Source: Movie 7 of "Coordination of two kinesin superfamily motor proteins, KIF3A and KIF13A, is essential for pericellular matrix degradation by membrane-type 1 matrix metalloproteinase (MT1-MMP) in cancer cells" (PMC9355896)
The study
The authors ask which kinesin motor proteins (KIFs) carry vesicles containing MT1-MMP, a membrane-bound enzyme that degrades extracellular matrix, in HT1080 human fibrosarcoma cells. They use siRNA knockdown, matrix degradation and invasion assays, and live imaging of tagged proteins.

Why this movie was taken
To view two candidate motors and the enzyme together in the same living cell. Cells were transfected with MT1-RFP (red, tagged MT1-MMP), KIF13A-GFP (green) and KIF3A-HaloTag (white, labelled with a coumarin Halo ligand for 15 min before imaging), with no siRNA mentioned. The written legend says KIF3A-GFP, but the on-screen label and main text say KIF13A-GFP. Cells sit on a gelatin film; confocal images every 3 s, 20 frames in this file, no printed clock. Five panels show the same field, left to right: all three channels merged, MT1-RFP, KIF13A-GFP, KIF3A-Halo, and KIF13A-GFP with KIF3A-Halo merged. Scale bar 22 µm.

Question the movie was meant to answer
Where in the cell is each motor found relative to MT1-RFP signal, and how do the labelled vesicles move over time?

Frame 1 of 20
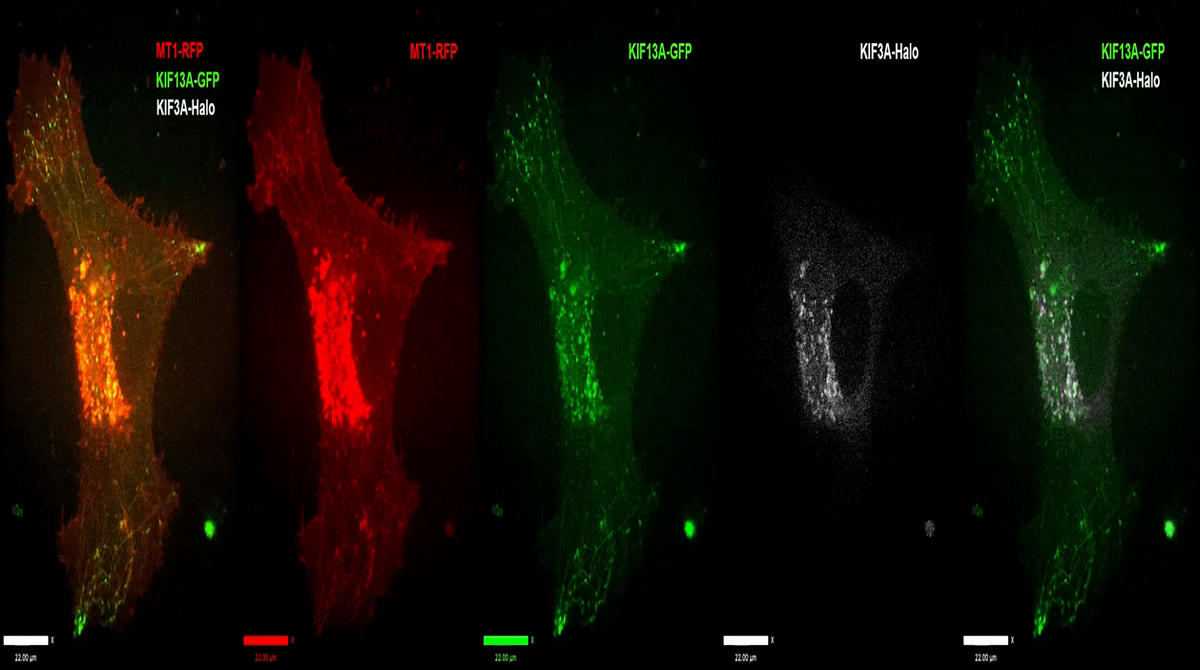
This HT1080 fibrosarcoma cell must move MT1-MMP, a membrane-anchored protease, from internal stores to the surface touching the gelatin. MT1-MMP is known to be endocytosed and returned in vesicles hauled along microtubules. Kinesins generally walk toward plus ends, which mostly face the cell edge. KIF13A (kinesin-3) is known to pull recycling endosomes into tubules [PMC9081326], while KIF3A works as part of kinesin-2, which in macrophages drives MT1-MMP vesicles outward [PMC10494930]. The movie asks whether the two motors share MT1-MMP carriers or serve different stretches of the route.

At the start, the cell holds most of its MT1-RFP in a dense store of vesicles beside the nucleus, probably late endosomes and lysosomes with some Golgi. Fainter MT1-RFP outlines the plasma membrane and its fine projections, so some enzyme has already reached the surface. KIF3A-Halo sits on puncta in the store, over a weak cytosolic haze that leaves the nucleus dark, and KIF13A-GFP marks a closely matching set of puncta, so the two motors probably share many organelles there. KIF13A also marks puncta and long thin tubules in the protrusions, some with faint MT1-RFP. It collects at two protrusion tips, as expected for a plus-end motor; the side corner is also fairly rich in MT1-RFP, the lower tip is not. The store's MT1-RFP is too bright and crowded to show which single vesicles carry which motor, and dim peripheral KIF3A could be missed. Transport direction is still unknown.

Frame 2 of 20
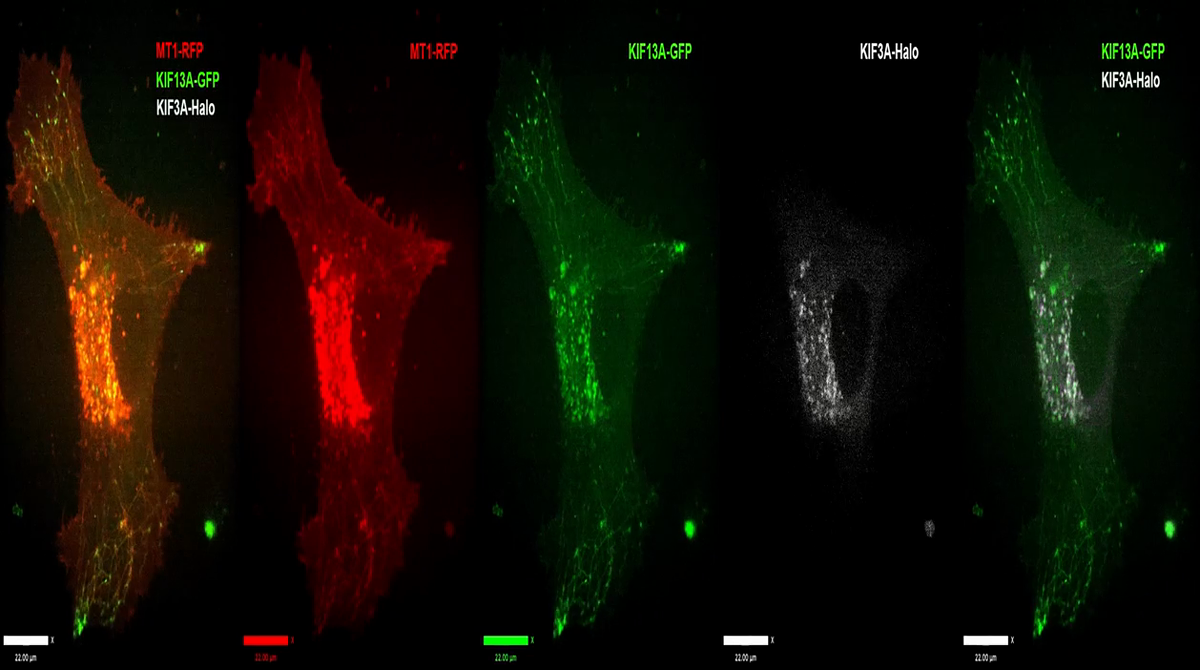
A KIF13A carrier is already on the move: along the margin just behind the side corner, a bright punctum advances toward the corner by roughly 2.5 µm in this 3 s step. That is close to the 1 µm/s typical of kinesins and points toward the cell edge, although one step cannot exclude a chance jump between neighbouring vesicles. It carries no MT1-RFP that I can separate from its surroundings.

In the upper protrusion, KIF13A marks the same long, nearly parallel threads as before, running from the distal puncta back toward the juxtanuclear store. They look a little clearer now because the picture is less noisy. This fits recycling endosomes drawn into tubules along microtubules, with membrane reaching between the store and the cell edge. Faint MT1-RFP lines follow some of them.

The KIF3A-Halo puncta beside the nucleus keep nearly the same arrangement, and no comparable KIF3A threads appear in the protrusion. The store therefore looks stable over seconds, as if most of its organelles are tethered or only jostling. KIF13A stays concentrated at the protrusion tips, with no visible change in surface MT1-RFP.

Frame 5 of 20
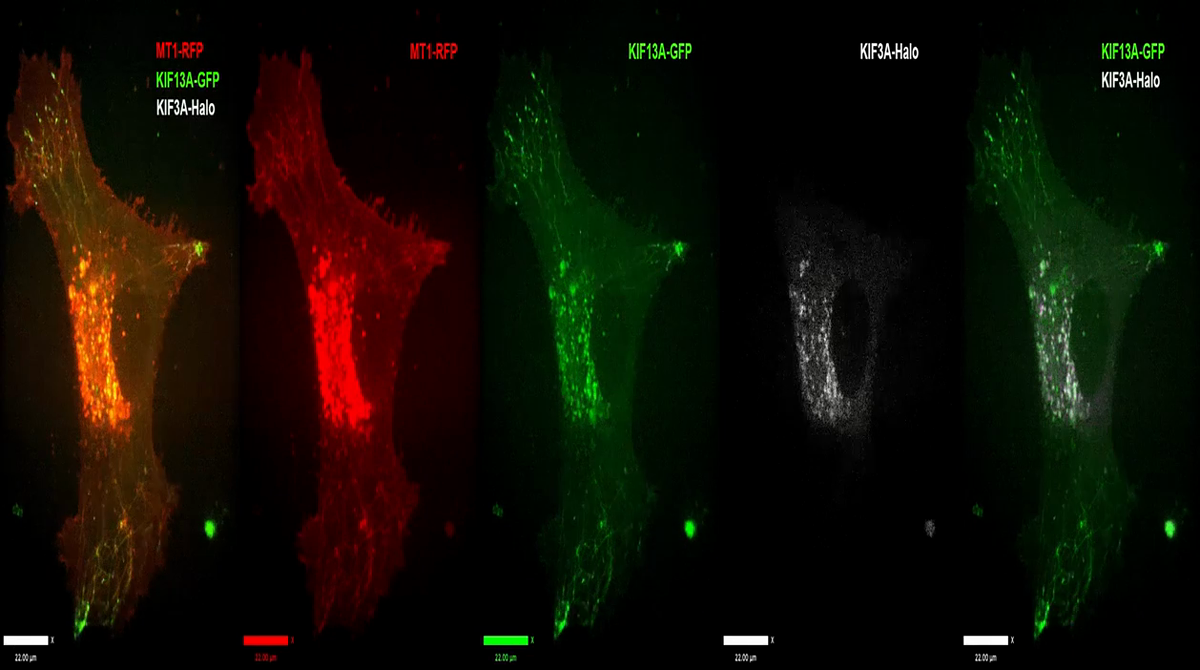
KIF13A delivers a carrier to the side corner. The punctum on the margin keeps advancing toward the tip at roughly 0.5 µm/s, then in the last frame stretches into a short tubule reaching up to the KIF13A patch. Steady movement at this speed toward the edge is what a plus-end kinesin would produce, and it helps explain how the patch is supplied; whether the membranes fuse cannot be told. No MT1-RFP stands out on this carrier, so it may be recycling membrane with little enzyme.

The patch itself only changes shape. In the upper protrusion the KIF13A puncta regroup while the long threads persist, so the threads are probably real tubules or carriers lined up on lasting tracks.

Beside the nucleus, the MT1-RFP store and its KIF3A puncta hold their arrangement over these 9 s, and even the isolated MT1-RFP vesicles at its nuclear side barely shift. These organelles are probably tethered or paused, despite having both motors among them. KIF3A loses only about 2% of its signal, too little to suggest that the motor is leaving.

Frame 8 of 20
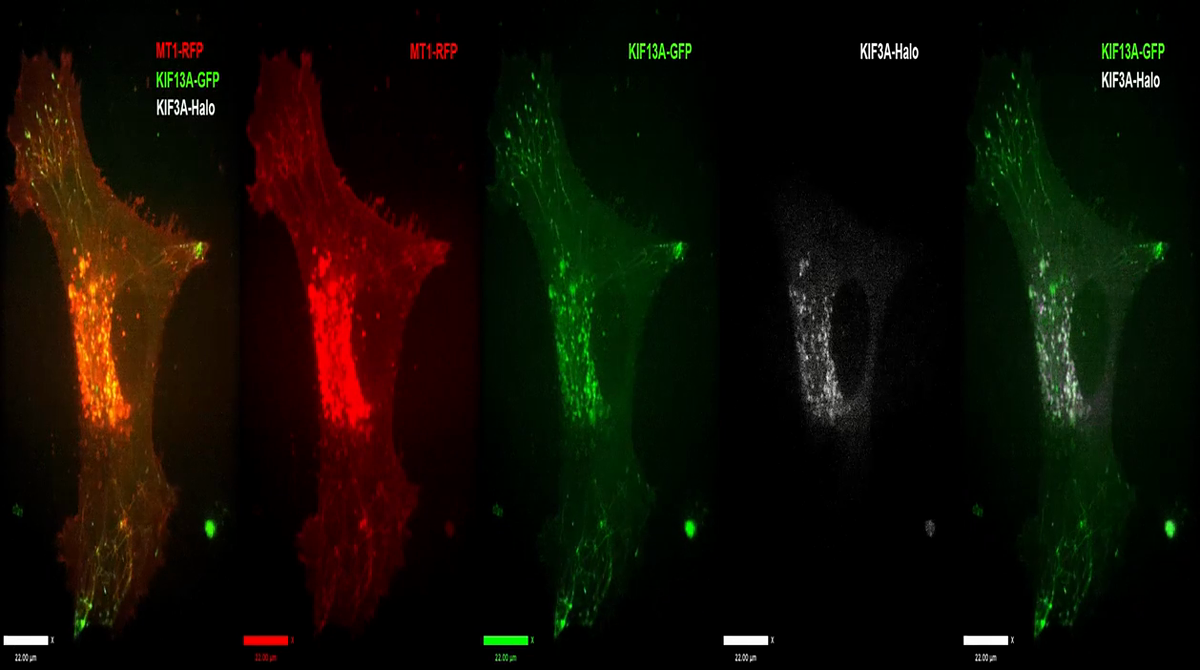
A second KIF13A carrier sets off toward the edge. In the lower protrusion, a punctum that had been parked among the curved tubules leaves them and moves steadily toward the distal margin, about 3 µm in 6 s. A pause followed by a run at roughly 0.5 µm/s is typical of a vesicle whose kinesin engages a microtubule. It shows no MT1-RFP above the surroundings.

In the upper protrusion, thin MT1-RFP lines still run in the same region and direction as the KIF13A threads, away from the crowded store where overlap is hard to judge. This fits enzyme held in recycling membrane that KIF13A is known to tubulate, though plasma membrane folds could add to the lines. The distal KIF13A puncta keep regrouping while the longest threads stay, suggesting that membrane moves or reshapes along lasting tracks.

KIF13A at the side corner changes shape back and forth, so the lobing there is fluctuation. Its persistence suggests retention near microtubule ends, or a balance of arrival and departure.

The juxtanuclear store and its KIF3A puncta stay in place, and no KIF3A is detectable on the peripheral tubules, although its signal is weak and noisy.

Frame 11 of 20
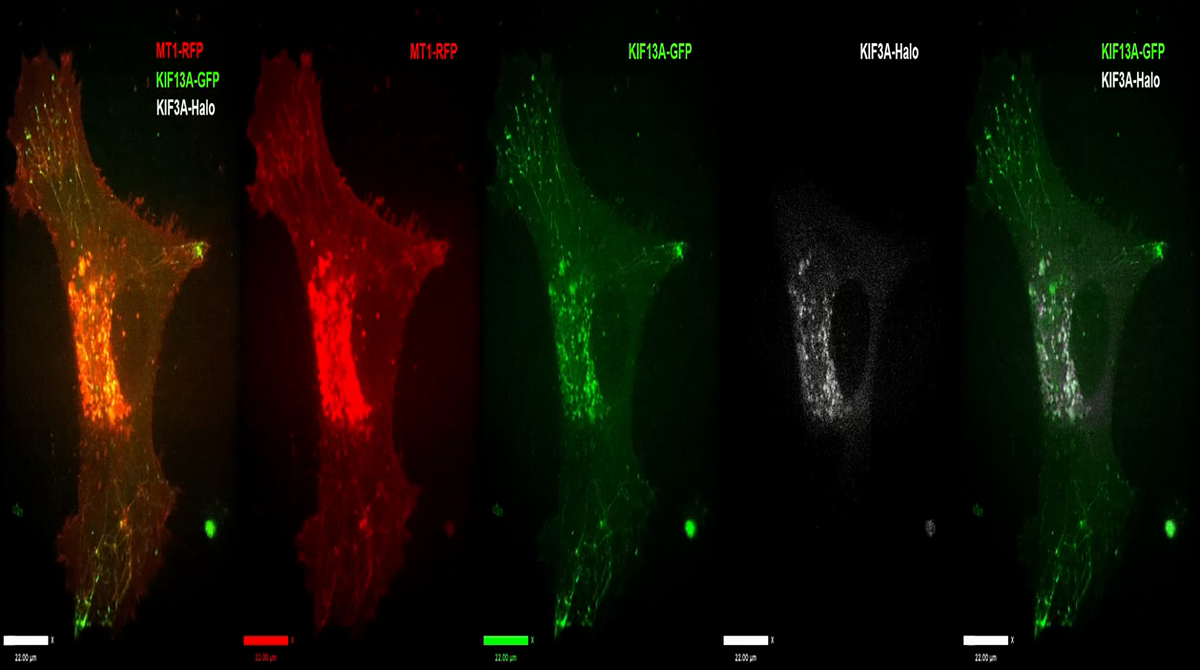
The KIF13A carrier in the lower protrusion completes its run, moving on toward the distal margin at about 0.5 µm/s and ending near the edge. Over 15 s it has covered about 8 µm in one direction, which fits plus-end transport, again without detectable MT1-RFP. So the fastest carriers seen here are rich in the motor but not visibly in the enzyme. A different, brighter KIF13A body appears on the nearby strand leading from the tip.

One MT1-RFP vesicle does move outward. At the end of the store facing the upper protrusion, a bright vesicle with weak KIF13A signal draws about 2 µm farther from its neighbours, several times more slowly than the KIF13A carriers. It could be transport in short bursts or drift with the surrounding membrane.

In the upper protrusion, MT1-RFP lines persist alongside the KIF13A threads, which makes enzyme within these tubules more likely, although surface folds remain possible. The side corner keeps its KIF13A patch. MT1-RFP there is higher than in nearby cytoplasm but does not rise, so no net gain of enzyme accompanies the motor.

KIF3A puncta remain in the store in nearly the same arrangement, again pointing to organelles that are tethered or paused for seconds.

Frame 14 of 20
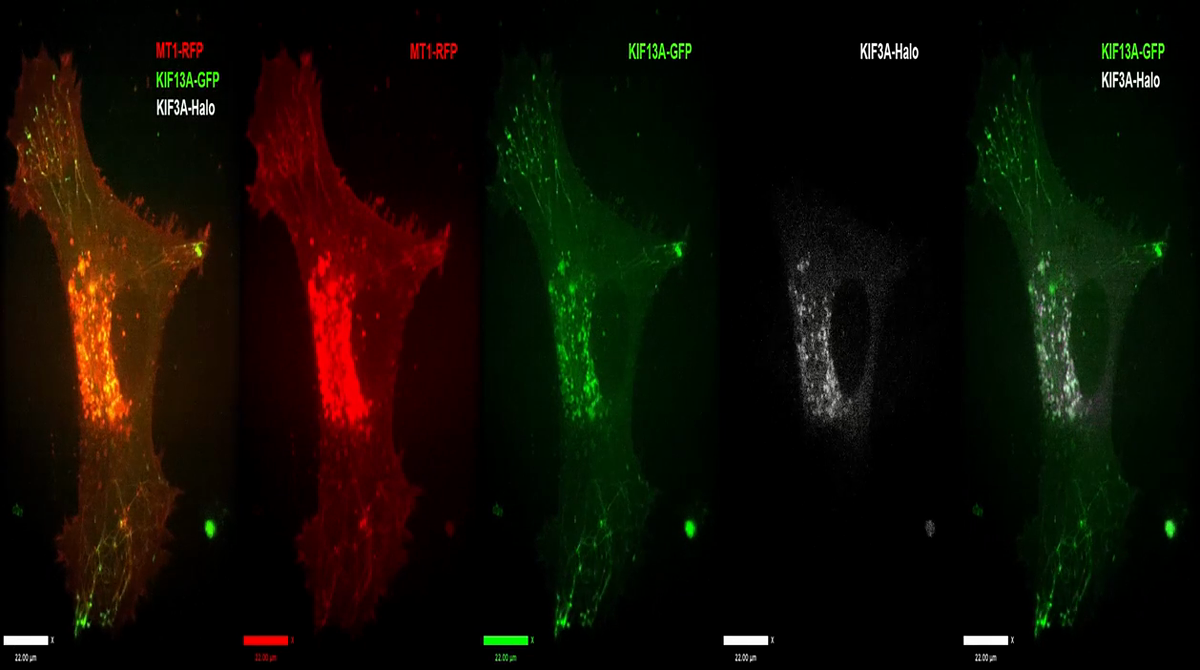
The cell extends membrane on both sides of the side corner. A thin MT1-RFP-bearing spike appears at one edge of the blunt tip, reaches about 4 µm within 6 s and is still there 3 s later, while a second, fainter one lengthens by about 2 µm from the opposite edge. The slower one looks like a filopodium pushed out by actin; the first appears so abruptly that a ruffle or existing projection swinging into focus is also likely. The KIF13A patch stays at the base, as expected if microtubule-bound cargo stops where actin takes over. MT1-RFP in the spikes probably comes from enzyme already in the plasma membrane; no vesicle is seen fusing there.

In the lower protrusion, a KIF13A body stretches into a short tubule and moves back toward the cell body by about 4 µm, then slips outward again. Carriers here are therefore pulled both ways, probably by kinesin against dynein or by elastic recoil of the tubule. The branched tubules at the bright junction still carry both MT1-RFP and KIF13A; their branching is hard to explain as surface folds, which supports enzyme inside KIF13A-bearing membrane.

The juxtanuclear store and its KIF3A puncta stay parked.

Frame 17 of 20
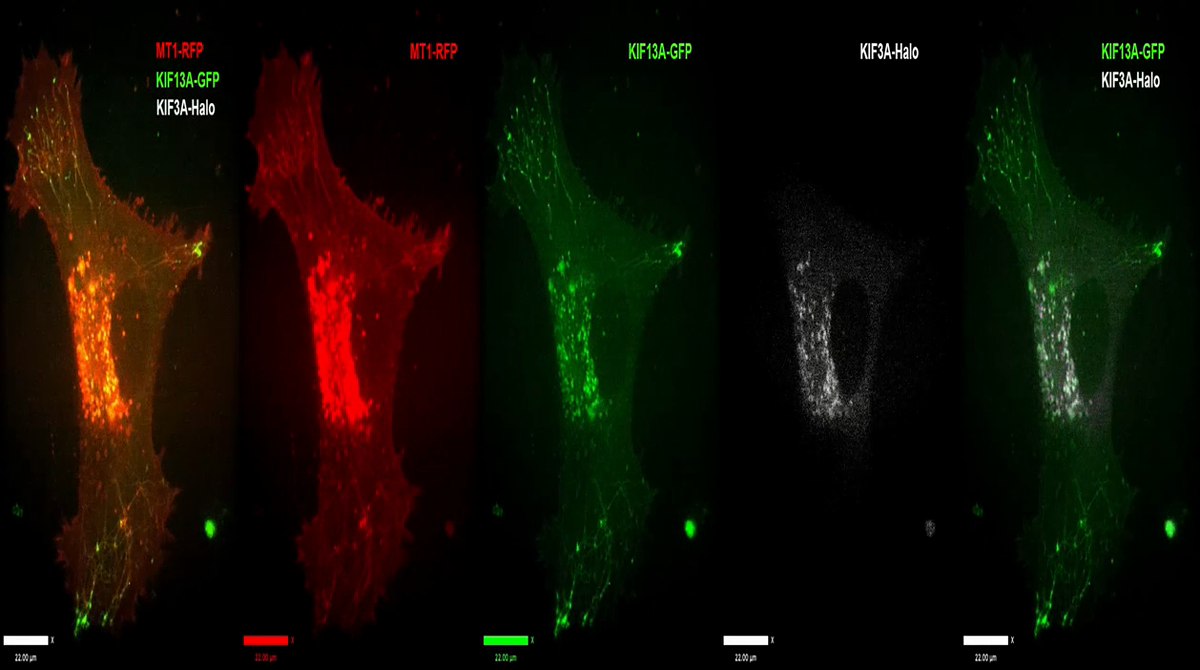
The lower protrusion reels in a KIF13A tubule. The body that had been slipping to and fro stretches into a straight tubule tied to a branch point, then, within one 3 s step, becomes a compact bright blob at that point, about 5 µm nearer the cell body. Retraction of the tubule into its node, by minus-end pulling or elastic recoil, would explain both the shortening and the brightening; scission is not visible. KIF13A there is thus not moving outward only. The branches around the brighter MT1-RFP junction stay as clear as before, so that part of the network is lasting.

The side-corner projection persists for these 9 s and broadens at its base, so it is more likely a real membrane spike or narrow ruffle than a brief swing into focus. The fainter spike on the opposite edge lengthens slowly by about 1 µm. The KIF13A patch between them becomes more lobed without shrinking, and stays out of the spikes apart from a trace of signal. That fits microtubule-borne carriers being held where actin-rich membrane begins, though neither filament system is labelled here.

The MT1-RFP vesicle beyond the store slips about 1 µm farther into the upper protrusion. The store and its KIF3A puncta keep their arrangement, so most of these organelles remain parked.

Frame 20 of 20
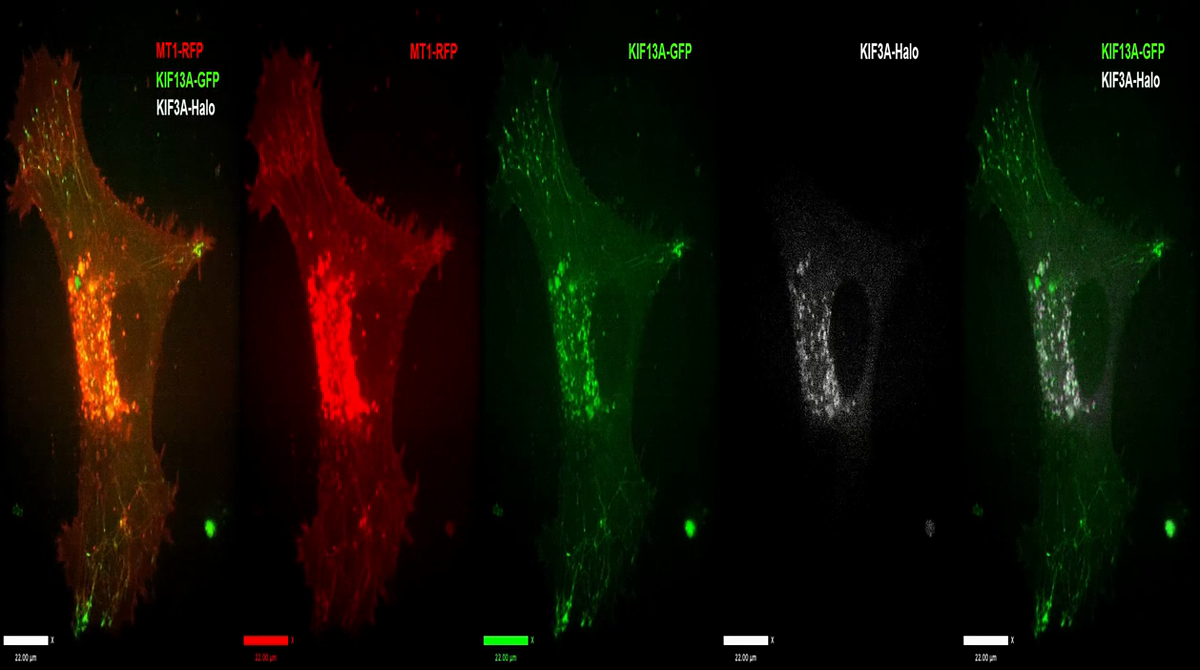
The store beside the nucleus shows its clearest change so far. In the last 3 s, a compact KIF13A-rich body appears near its upper end, inside a small MT1-RFP-poor gap that was already there. KIF13A signal in the gap nearly triples while MT1-RFP stays low and no KIF3A appears. A KIF13A-bearing endosome may have moved in or risen into focus; one frame cannot separate these from local motor recruitment. Neighbouring MT1-RFP organelles and KIF3A puncta largely hold their places. So although the two motors mark many of the same puncta here, not every KIF13A membrane carries KIF3A or much MT1-MMP.

At the side corner, the tall spike gives way to a broader ruffle with a new short projection, while the thin spike on the opposite edge persists; the KIF13A patch splits into lobes behind them. Another thin MT1-RFP spike appears in the final frame on the shoulder of the lower protrusion. There, the KIF13A blob slides off sideways from its node, and the upper threads persist.

Over the movie, KIF13A marks both store and periphery and some of its carriers move in both directions, while detectable KIF3A puncta stay near the nucleus. That fits motors serving overlapping but different stretches of the route, but localization alone does not show which motor moves the enzyme, and no MT1-RFP carrier was followed to delivery.

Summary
MT1-MMP must travel between internal stores and the surface facing the gelatin, probably on motor-driven endosomes. From 0 to 57 s, this cell kept most MT1-RFP in a store beside the nucleus, with less on the plasma membrane. KIF3A-Halo puncta stayed in that store, largely coincided with KIF13A-GFP puncta there, and kept their arrangement over several seconds while shifting slowly over the minute, so most organelles were probably tethered or paused.

KIF13A also marked peripheral puncta, tubules and protrusion tips. Threads in the upper protrusion, with MT1-RFP lines alongside, and branched tubules carrying both proteins in the lower one were present from the first frame. Individual KIF13A carriers moved: one ran to the side-corner patch (0–12 s), another about 8 µm toward the lower edge (15–30 s), both near 0.5 µm/s and without detectable MT1-RFP. A third body was drawn inward, outward and inward again (30–48 s). One MT1-RFP vesicle crept about 4 µm out from the store. Around 33–39 s spikes rose on both sides of the corner while the KIF13A patch stayed behind them; one broadened into a ruffle by 57 s. At 57 s a KIF13A-rich body appeared in an MT1-RFP-poor gap in the store. Delivery of enzyme to the surface was never seen. Distances are approximate, because the panels are squeezed about twofold sideways.

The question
The movie answers the location question partly. KIF3A is detectable mainly among the MT1-RFP-rich organelles beside the nucleus, largely on the same puncta as KIF13A (frames 1–20). KIF13A is there and also along peripheral tubules, some with MT1-RFP, and at protrusion tips, where KIF3A shows no matching patch. Crowded, bright MT1-RFP hides which organelles in the store share all three labels. Weak KIF3A signal could conceal peripheral motors: in other cells of this study, KIF3A-GFP extends into the protrusions.

Movement is also answered partly: central organelles mostly hold position while KIF13A carriers make outward runs (frames 1–5, 6–11) and one moves in both directions (frames 11–17). The slow MT1-RFP vesicle (mostly frames 9–18) is the only clear outward enzyme movement, and its motor is unknown. Different motors for different stretches of the route is plausible but unproven without knockdown.

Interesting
First, the fast KIF13A carriers show no MT1-RFP, while the one MT1-RFP vesicle seen leaving the store moves several times more slowly. KIF13A may haul mostly enzyme-poor recycling membrane, or overexpression may load empty tubules, since extra KIF13A is known to stabilize long recycling tubules [PMC9081326]. The runs are clear; only a few carriers were followed. Faster imaging with endogenously tagged KIF13A and brighter MT1-MMP would test this.

Second, the KIF13A-rich body in the store at 57 s lacks much MT1-RFP or KIF3A, perhaps a recycling endosome separate from enzyme-rich late endosomes. Its appearance is clear, its origin uncertain, since one frame cannot exclude a focus change. Fast volumetric imaging with Rab11 and Rab7 markers would help.

Third, branched tubules meet at a lasting bright junction in the lower protrusion, and a nearby tubule retracts into a node of the same network. This suggests a peripheral sorting endosome that could recycle enzyme locally without passing through the central store. Shared label is moderately convincing; sorting is a guess. Photoactivating MT1-MMP at the junction, with a pH-sensitive surface tag and KIF13A knockdown, would test it.

